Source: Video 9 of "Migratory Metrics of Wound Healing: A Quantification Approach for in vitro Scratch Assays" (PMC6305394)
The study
The authors combine the scratch assay with live cell imaging of cultured cells, mainly human high-grade serous ovarian cancer lines (A4, OVCA420, OVCAR3). They measure displacement, velocity and number of nearest neighbours to tell individual from collective cell migration.

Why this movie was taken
It is one of three movies, one per line, of cells given the growth factor TGFβ (10 ng/mL), used as an inducer of epithelial to mesenchymal transition. Other movies show the lines with and without serum. Here a confluent OVCAR3 layer was scratched with a 200 µL pipette tip; the protocol adds growth factors in serum-free medium. Mitomycin C (10 µg/mL) was added to block cell division. Single grey-scale panel; no fluorescent marker is mentioned for this movie. The protocol uses a 10X objective, 37°C, 5% CO2 and one image every 30 min. The printed clock runs from 0 to 16 h. Scale bar 500 µm. The cell-free band across the middle is the scratch.

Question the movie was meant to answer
How do OVCAR3 cells at the scratch edges behave over time with TGFβ, and do they move singly, together or not at all?

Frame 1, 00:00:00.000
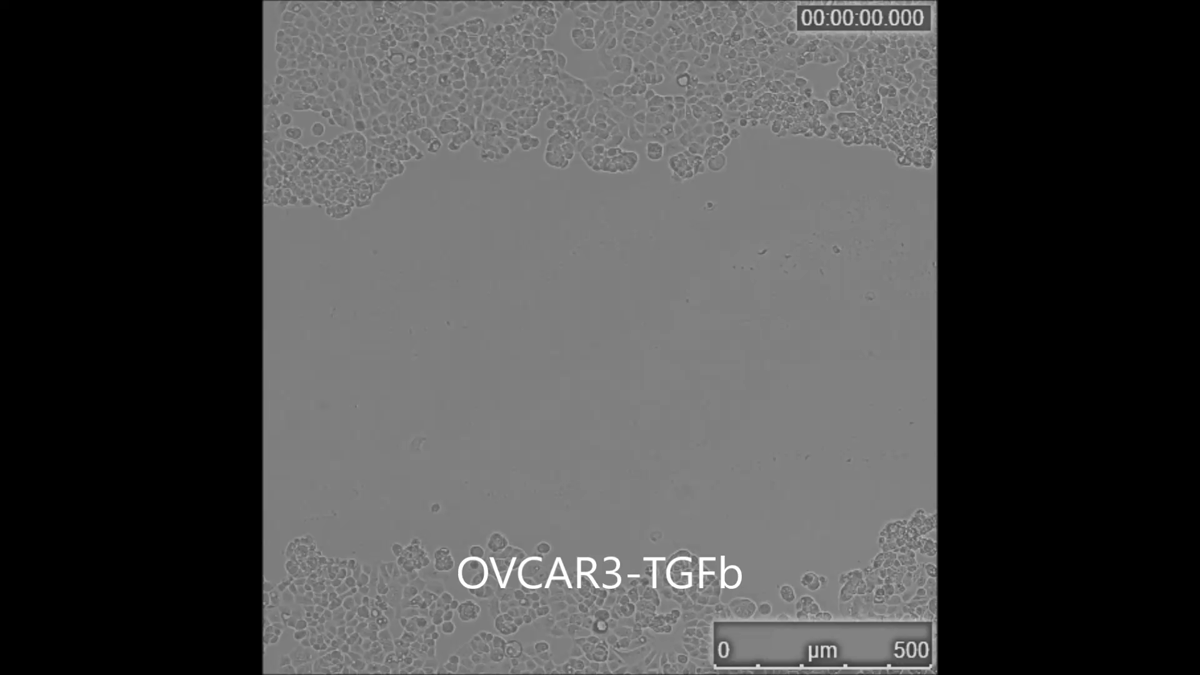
OVCAR3 cells are ovarian carcinoma cells that keep much of their epithelial character, and here they form a sheet of small, tightly packed polygons pressed against one another. In epithelia generally, cadherin junctions tied to actin hold such a sheet together. When a scratch removes neighbours, edge cells lose contact on one side, can extend Rac-driven lamellipodia onto the bare surface and may pull followers along through those junctions. TGFβ, acting through SMAD and other pathways, can weaken the junctions and favour single, elongated, motile cells. The experiment asks whether these cells take that route, advance as a sheet or stay put. With mitomycin C blocking division, any closure should come mainly from migration and spreading.

At time zero the wound is fresh, roughly 0.8 to 0.9 mm across and essentially free of cells. Its margins are ragged, with rounded cells heaped into compact clumps, probably where the tip tore and rolled the sheet and cells detached from the substrate but not from each other. No edge cell shows a clear broad lamellipodium or a spindle shape, so neither migration nor a mesenchymal change is evident yet. Small holes behind the margin show the layer is not fully confluent, giving inner cells free edges too.

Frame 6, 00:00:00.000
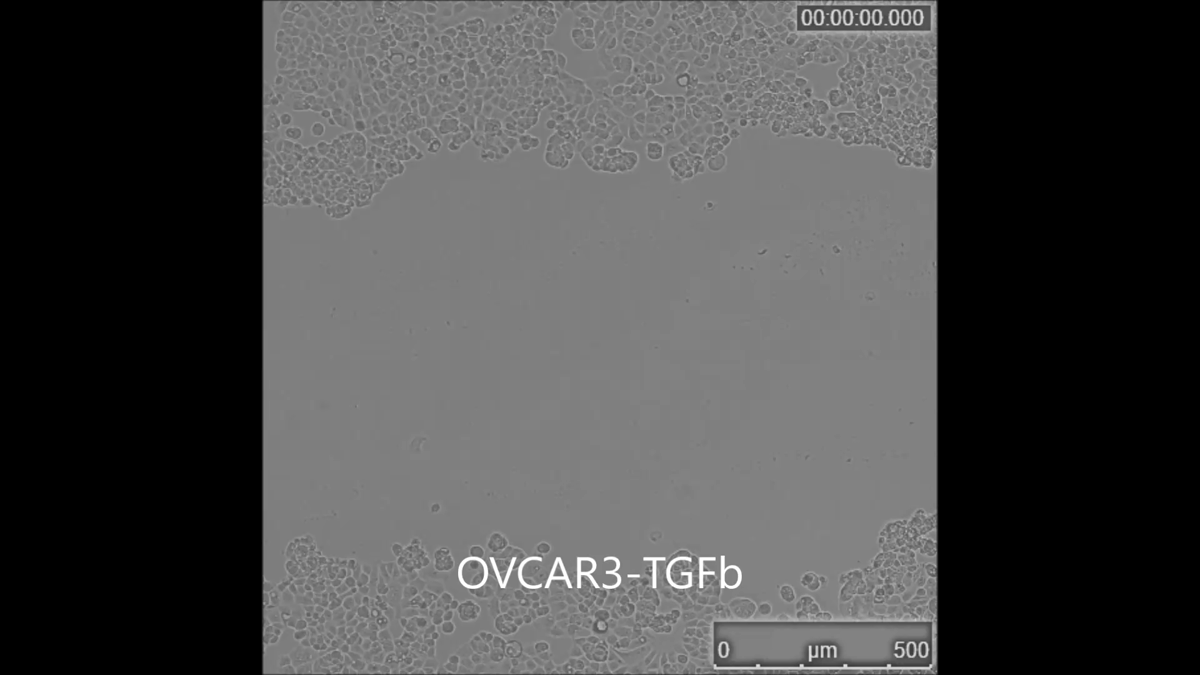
The OVCAR3 cells have not visibly changed: the clock still reads zero, and the edge clumps, the isolated round cells and the holes behind the margin keep the same outlines and positions. Because this is the same time point, the stillness says nothing about whether the cells can move or how they respond to TGFβ. Any EMT-like change in shape would in any case be expected later, since in other epithelial cells SMAD-driven transcription and loss of junctions usually take many hours to days.

This remains the baseline for judging migration. One refinement to the earlier width: because the torn margins are so uneven, the gap runs from about 0.75 mm, where the clumped sheet juts out, to about 1 mm where it is recessed, so advance is best measured locally along each edge.

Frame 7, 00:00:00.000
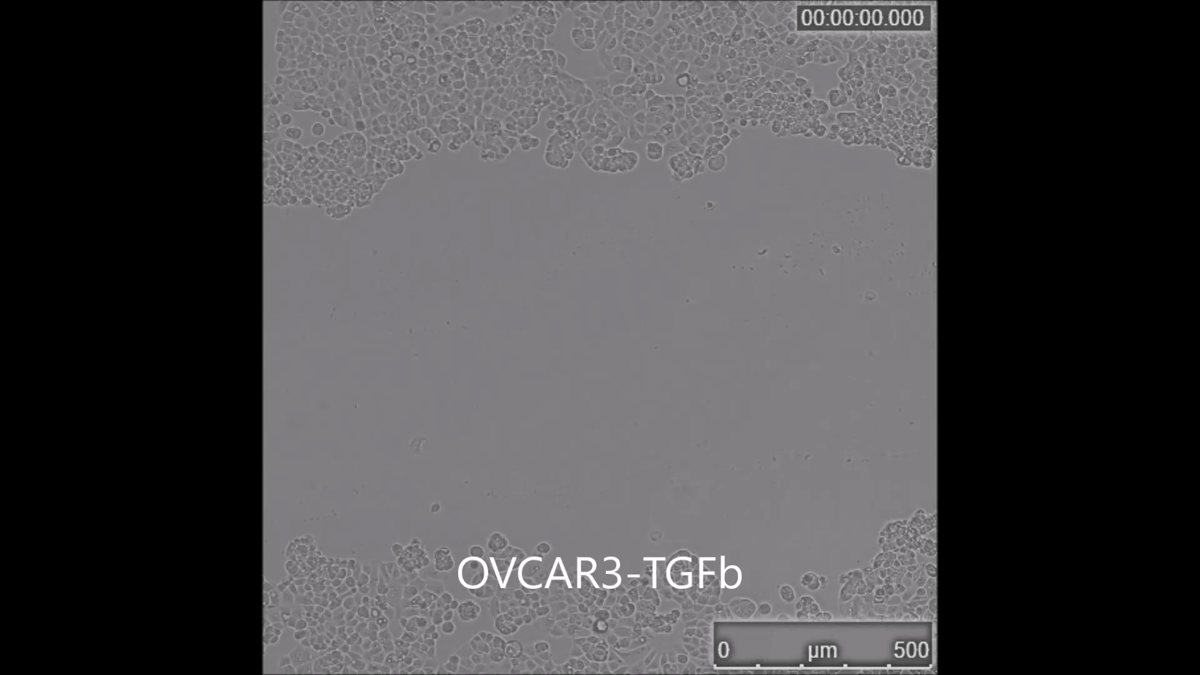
The OVCAR3 cells are still at time zero and show no biological change: both wound margins, the rounded clumps along them and the few small bodies left on the bare surface keep the same shape and place. The slight overall shift in tone affects the empty substrate as much as the cells, so it does not reflect a cell response. Because no experimental time has passed, this stillness cannot be read as a failure to migrate or as resistance to TGFβ.

The cleared zone holds almost no attached, spread cells. If single cells appear there later, they will therefore most likely have left the margins or settled from the medium, and following them back in time should tell these apart.

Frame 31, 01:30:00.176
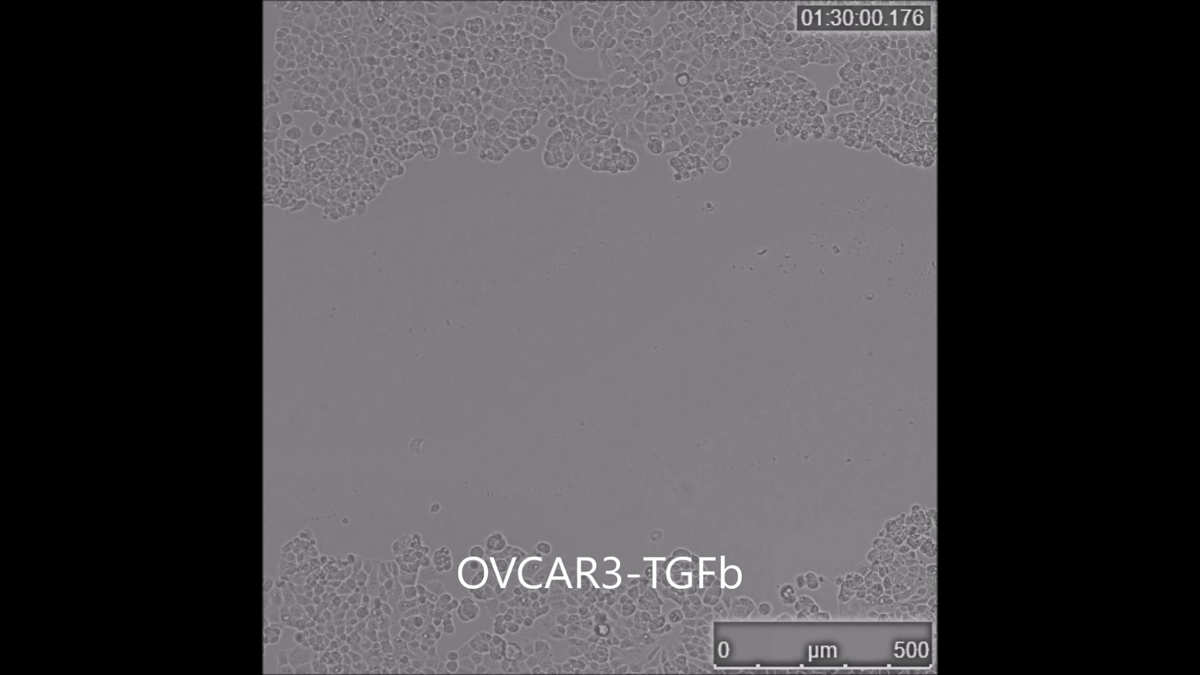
The OVCAR3 cells are rearranging within the margins but have barely entered the wound in the first 90 minutes. Along the upper edge, small rounded cells shift against their neighbours and loose lobes settle into tighter contact, while the overall outline hardly moves. The lower clumps protrude roughly 10 µm farther, less than a cell diameter, which could be spreading or relaxation of torn, heaped tissue as easily as migration.

Cells probably are rebuilding adhesions to the substrate and to each other after the tear, with actomyosin tension along the free edge keeping the clumps compact. No broad lamellipodium, leader cell or spindle-shaped cell is evident, so the frames give no sign yet of a mesenchymal response to TGFβ; it is still early for one that depends on transcription. A small round body now lies on the bare surface near the lower margin, but it appeared without a visible path from the edge, so it probably settled from the medium.

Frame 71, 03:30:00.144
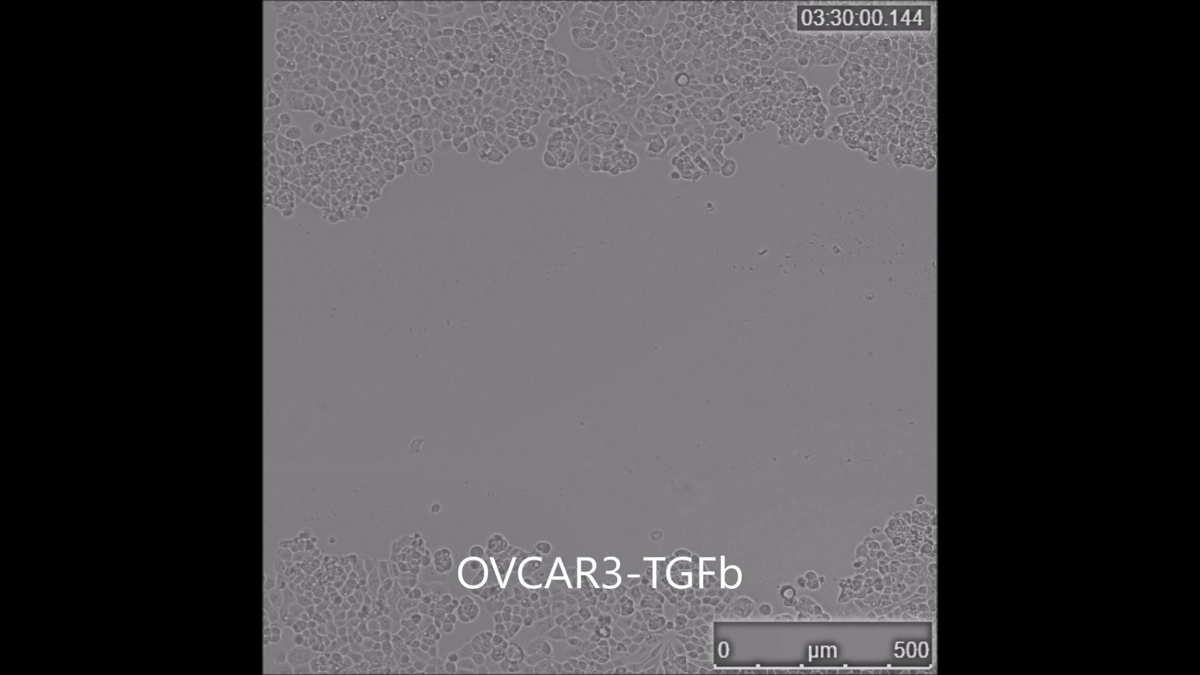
The OVCAR3 cells are still reorganising locally rather than closing the wound: over these two hours the margins shift by only a few micrometres in most places, about 10 µm at most, and the clumps reshape. In the large lobe of the upper margin, cells pack closer and the outline becomes knobblier. A small cluster at the lower margin rounds into a smoother ball, as expected if cadherin adhesion and cortical actomyosin tension outweigh spreading on the substrate there.

Elsewhere the balance tips toward spreading. On the flank of the large lower clump, one edge cell flattens into a smooth, broad front and pushes out roughly 20 µm between 2 and 3.5 h while still joined to its neighbours. This looks like a lamellipodium, probably Rac-driven, and is an epithelial way of moving, not an escape.

One rounded body, about 40 µm across and so either a large cell or a few cells together, separates from beside the upper lobe. It moves roughly 35 µm in the first hour, then stops. It shows no lamellipodium or elongation, so it was probably squeezed out by the contracting lobe or released from a weak attachment, not crawling away by EMT. TGFβ has produced no visible spindle cells so far.

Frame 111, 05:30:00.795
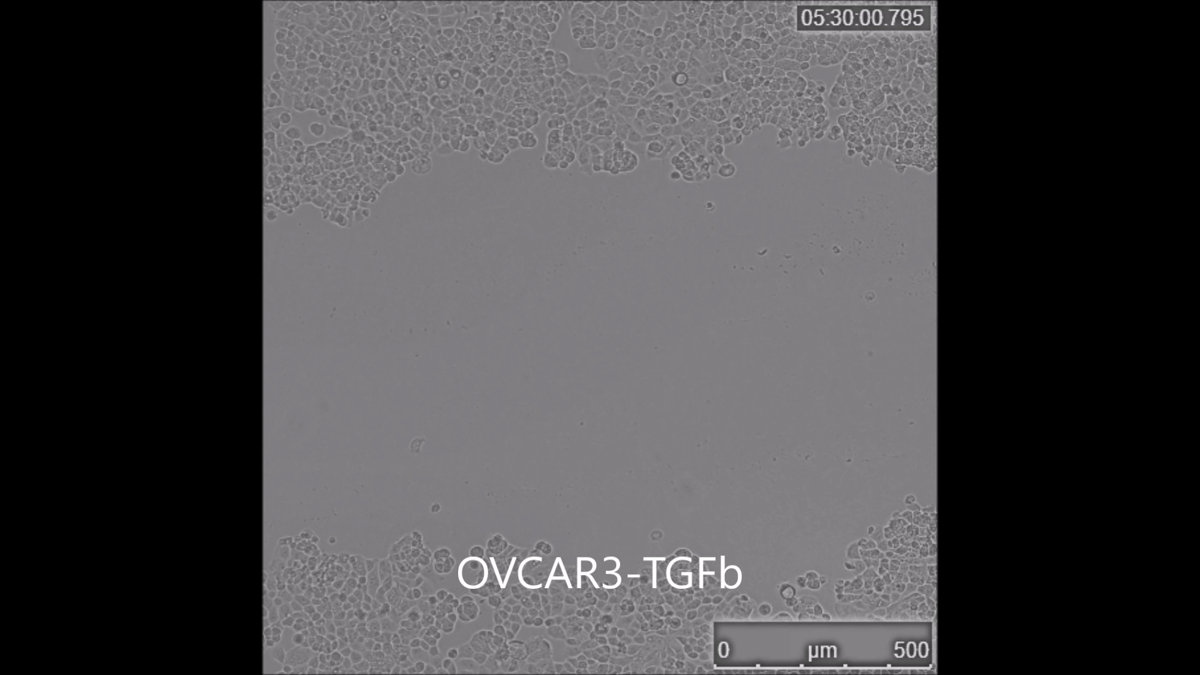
The OVCAR3 cells remain a cohesive sheet that advances only a few micrometres, but some edge cells are gripping the substrate. On the flank of the large lower clump, a flat cell keeps extending a smooth, fan-shaped front by about 10 µm/h, and the cells behind it are stretched toward it. This lasting, lamellipodium-like front makes it resemble a small local leader that keeps its junctions.

The large rounded cell or small cluster beside the upper lobe loses its bright rim over the last hour, becomes irregular in outline and touches the margin again. It has probably flattened as integrin adhesions formed, so its earlier release was not the start of single-cell escape. Farther along the upper edge, one cell is drawn out as a thin process roughly 40 to 50 µm long at 4.5 h and is compact again half an hour later: a brief probe, not a stable spindle shape.

The tip of the upper lobe pushes out only about 10 µm. A small round cell at the top of the lower clump shifts roughly 25 µm along the edge, and another comes loose at the far end of the upper lobe, still rounded.

After 5.5 h with TGFβ, no cell has left the sheet as a lasting spindle. Without an untreated comparison here, TGFβ's contribution cannot be judged.

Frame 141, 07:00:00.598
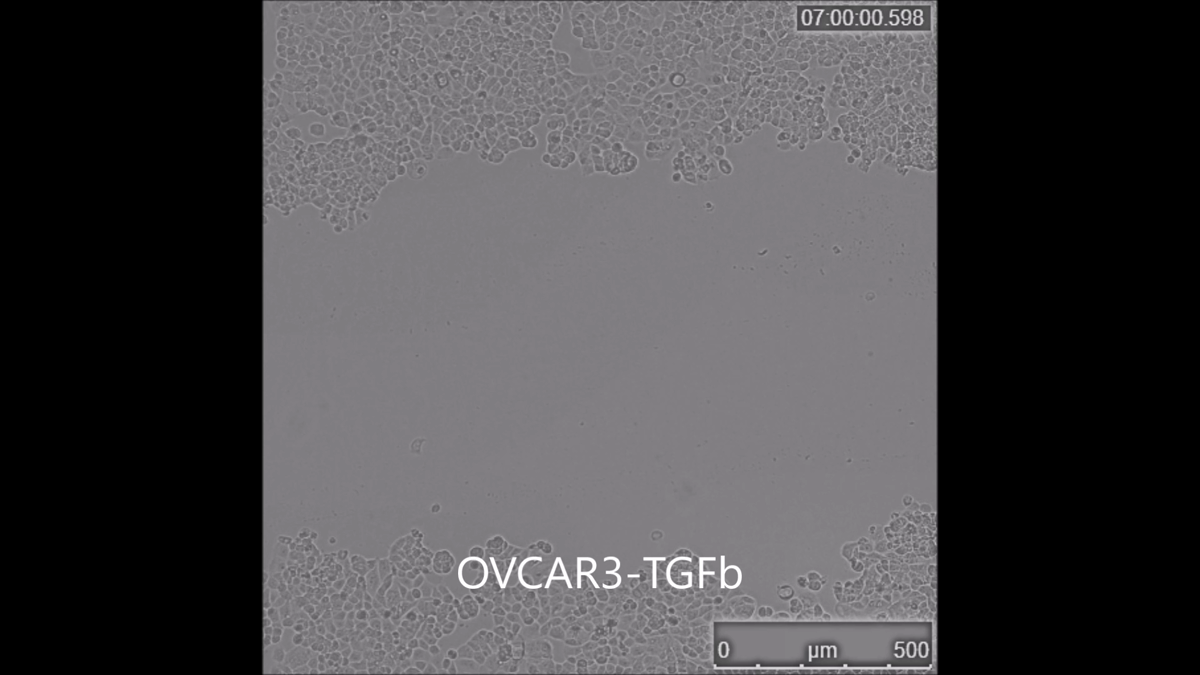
The OVCAR3 cells are still exchanging places within the margins more than migrating into the wound: after 7 h both fronts have moved only a few micrometres in this interval, and the foremost lobe of the upper edge gains about 10 µm, mostly as one small rounded cell pushed out at its tip. The flat, fan-shaped cell on the lower clump still holds its broad front and gains about 10 µm more, slowing by the end. It stays joined to stretched neighbours, so it acts as a leader for at most a few cells, and the sheet as a whole does not follow.

The large body beside the upper lobe now has a pale, rounded periphery around a denser centre. This fits the spreading suggested earlier, but swelling of a damaged cell could look similar, and it does not crawl away.

Farther along the upper edge, a bulbous cell is drawn against its cluster and becomes oval within half an hour, probably because adhesion and cortical tension outweigh its grip on the substrate. Just behind the margin, a narrow, wedge-shaped cell becomes distinct while keeping its neighbours. Tension across the sheet could stretch it, so one such cell is weak evidence for EMT. Movement therefore remains local and mostly cohesive.

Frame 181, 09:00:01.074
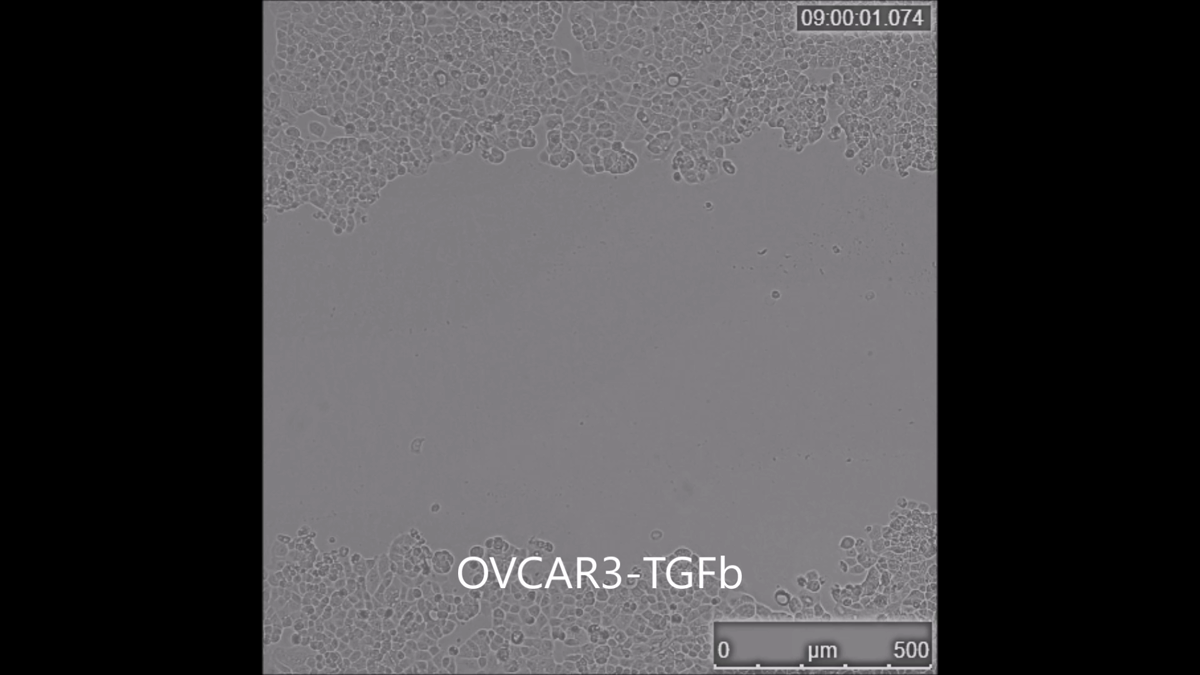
The OVCAR3 margins still hold their lines to within a few micrometres at 9 h, but one small round cell leaves the upper edge. It appears just beyond the margin at 7.5 h and, if it is the same cell at each half-hour step, travels about 325 µm into the wound by 9 h. At over 3 µm/min, with no elongation or protrusion, it was probably loosely attached and rolled or drifted in the medium. Crawling carcinoma cells are usually much slower, so this is poor evidence for TGFβ-driven EMT.

The large body beside the upper lobe loses its dense centre within half an hour, leaving a thin, faint patch against the edge. This could be extreme spreading or the remnant of a lysed cell, so earlier spreading remains unproven.

At the lower clump, the fan-shaped edge cell stops advancing, draws in its broad front and by 8.5 to 9 h has become a sharply bounded sphere about 30 µm across, still touching its neighbours. A cell rounding up like this may be losing adhesion or entering mitosis; mitomycin C makes mitosis less expected but does not exclude it. The sheet behind neither scatters nor visibly advances.

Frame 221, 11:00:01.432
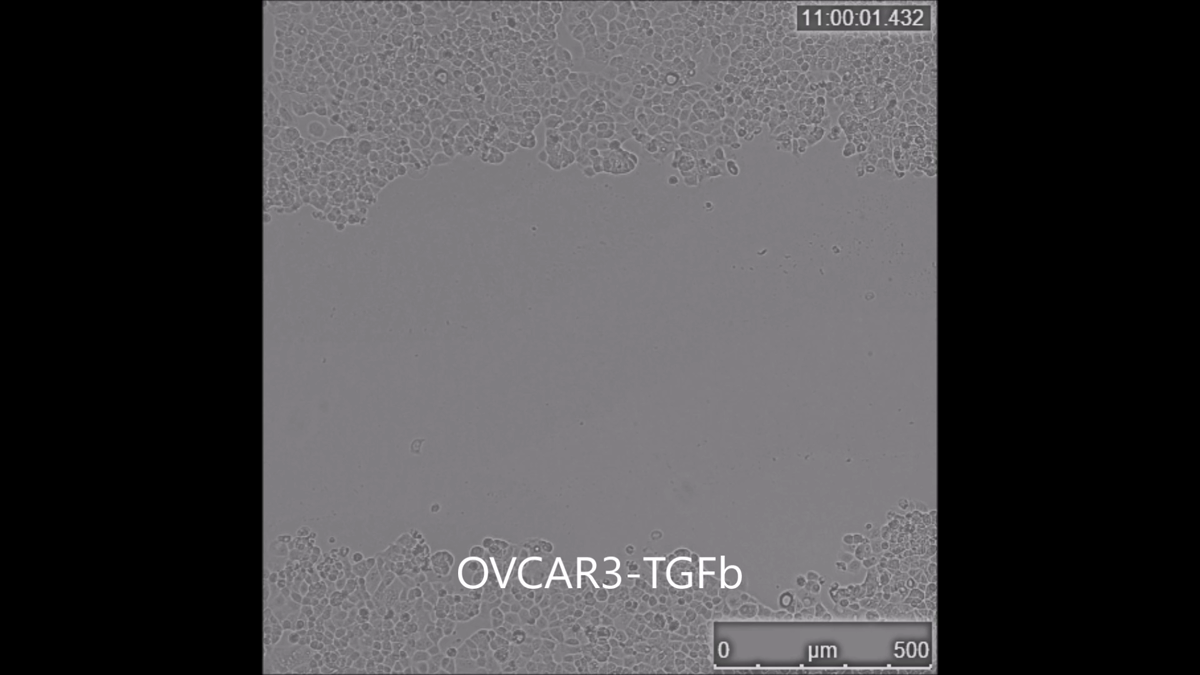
One OVCAR3 edge cell at the lower clump most likely divides: the cell that rounded up at 9 h is replaced at 10 h by two smaller round cells pressed side by side, which flatten together by 11 h without leaving their neighbours. Its broad-fronted crawling therefore probably ended in mitosis, and mitomycin C did not stop every division. Otherwise the sheet stays cohesive and both fronts move by only about 10 µm at most, while cells behind the upper margin spread into the largest internal hole, which loses about a third of its area in these two hours.

The loose round cell crosses the rest of the wound without the sheet. It keeps a steady diagonal course for about 650 µm in 1.5 h, at up to nearly 10 µm/min, then almost stops just outside the lower margin. That speed with a round shape strengthens the case for rolling or drifting in the medium. A second, smaller round body shifts about 100 µm away from the upper edge in half an hour and then stops; it could be a shed cell or a fragment. Counted as migration, such passengers would inflate single-cell velocity.

At the left lobe of the upper edge, loose cells draw in and the tip recedes about 10 µm, probably through cell-cell adhesion and actomyosin tension. There is still no visible spindle-shaped, EMT-like escape with TGFβ.

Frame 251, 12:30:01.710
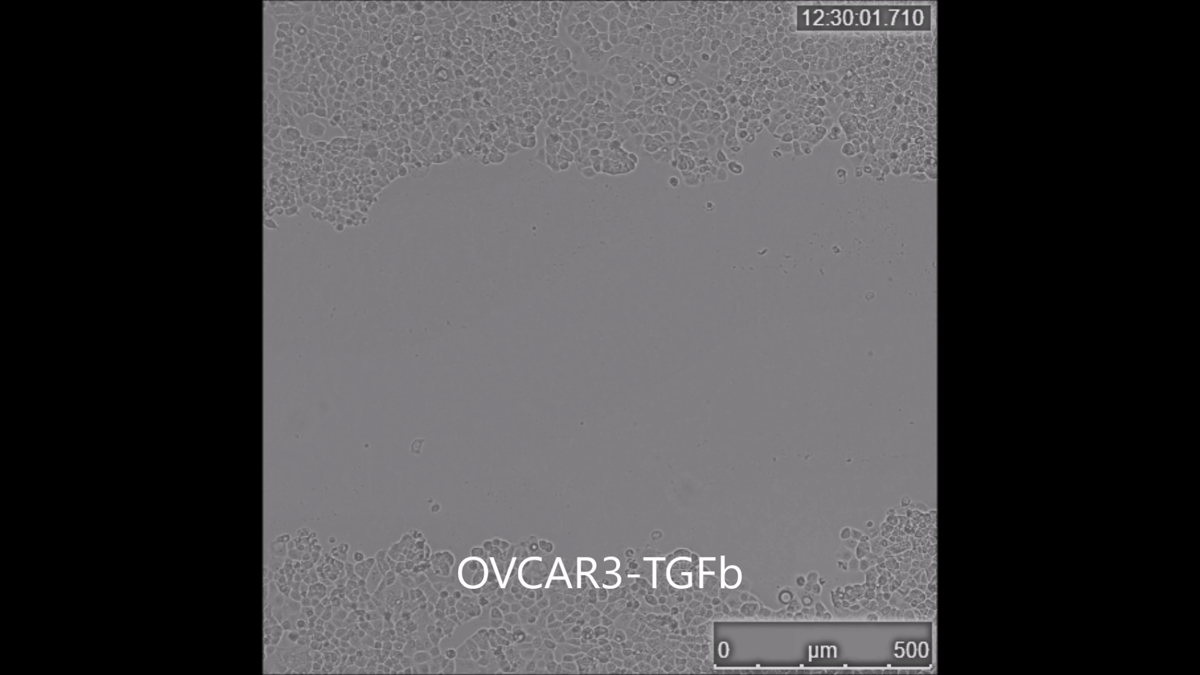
The OVCAR3 sheet moves only slightly at 12.5 h: most of both fronts shift by a few micrometres from 11 h and the tip of the large upper lobe stays in place, though the opposite end of the upper edge edges out roughly 10 µm. Behind that edge, the largest internal hole shrinks by about another third as bordering cells spread into it, so the cells are filling small gaps faster than they advance on the wide one. The two cells formed at the lower clump stay flat, paired and attached.

One edge cell beside the large lobe, at the limit of the field, shifts roughly 15 to 20 µm outward and along the edge, and changes from round to tapered over about an hour. Its polarised shape suggests a grip on the substrate. A single pointed cell, partly out of view at first, is weak evidence for TGFβ-driven EMT, and no neighbours follow it.

Farther along the upper edge, a rounded cell now sits just clear of the margin, probably shed from weak contacts. The cell that crossed the wound has stayed beside the lower margin for 1.5 h, still round, so it has lodged or weakly attached without spreading or crawling. The faint patch beside the lobe is also static, which favours a remnant over an actively spreading cell.

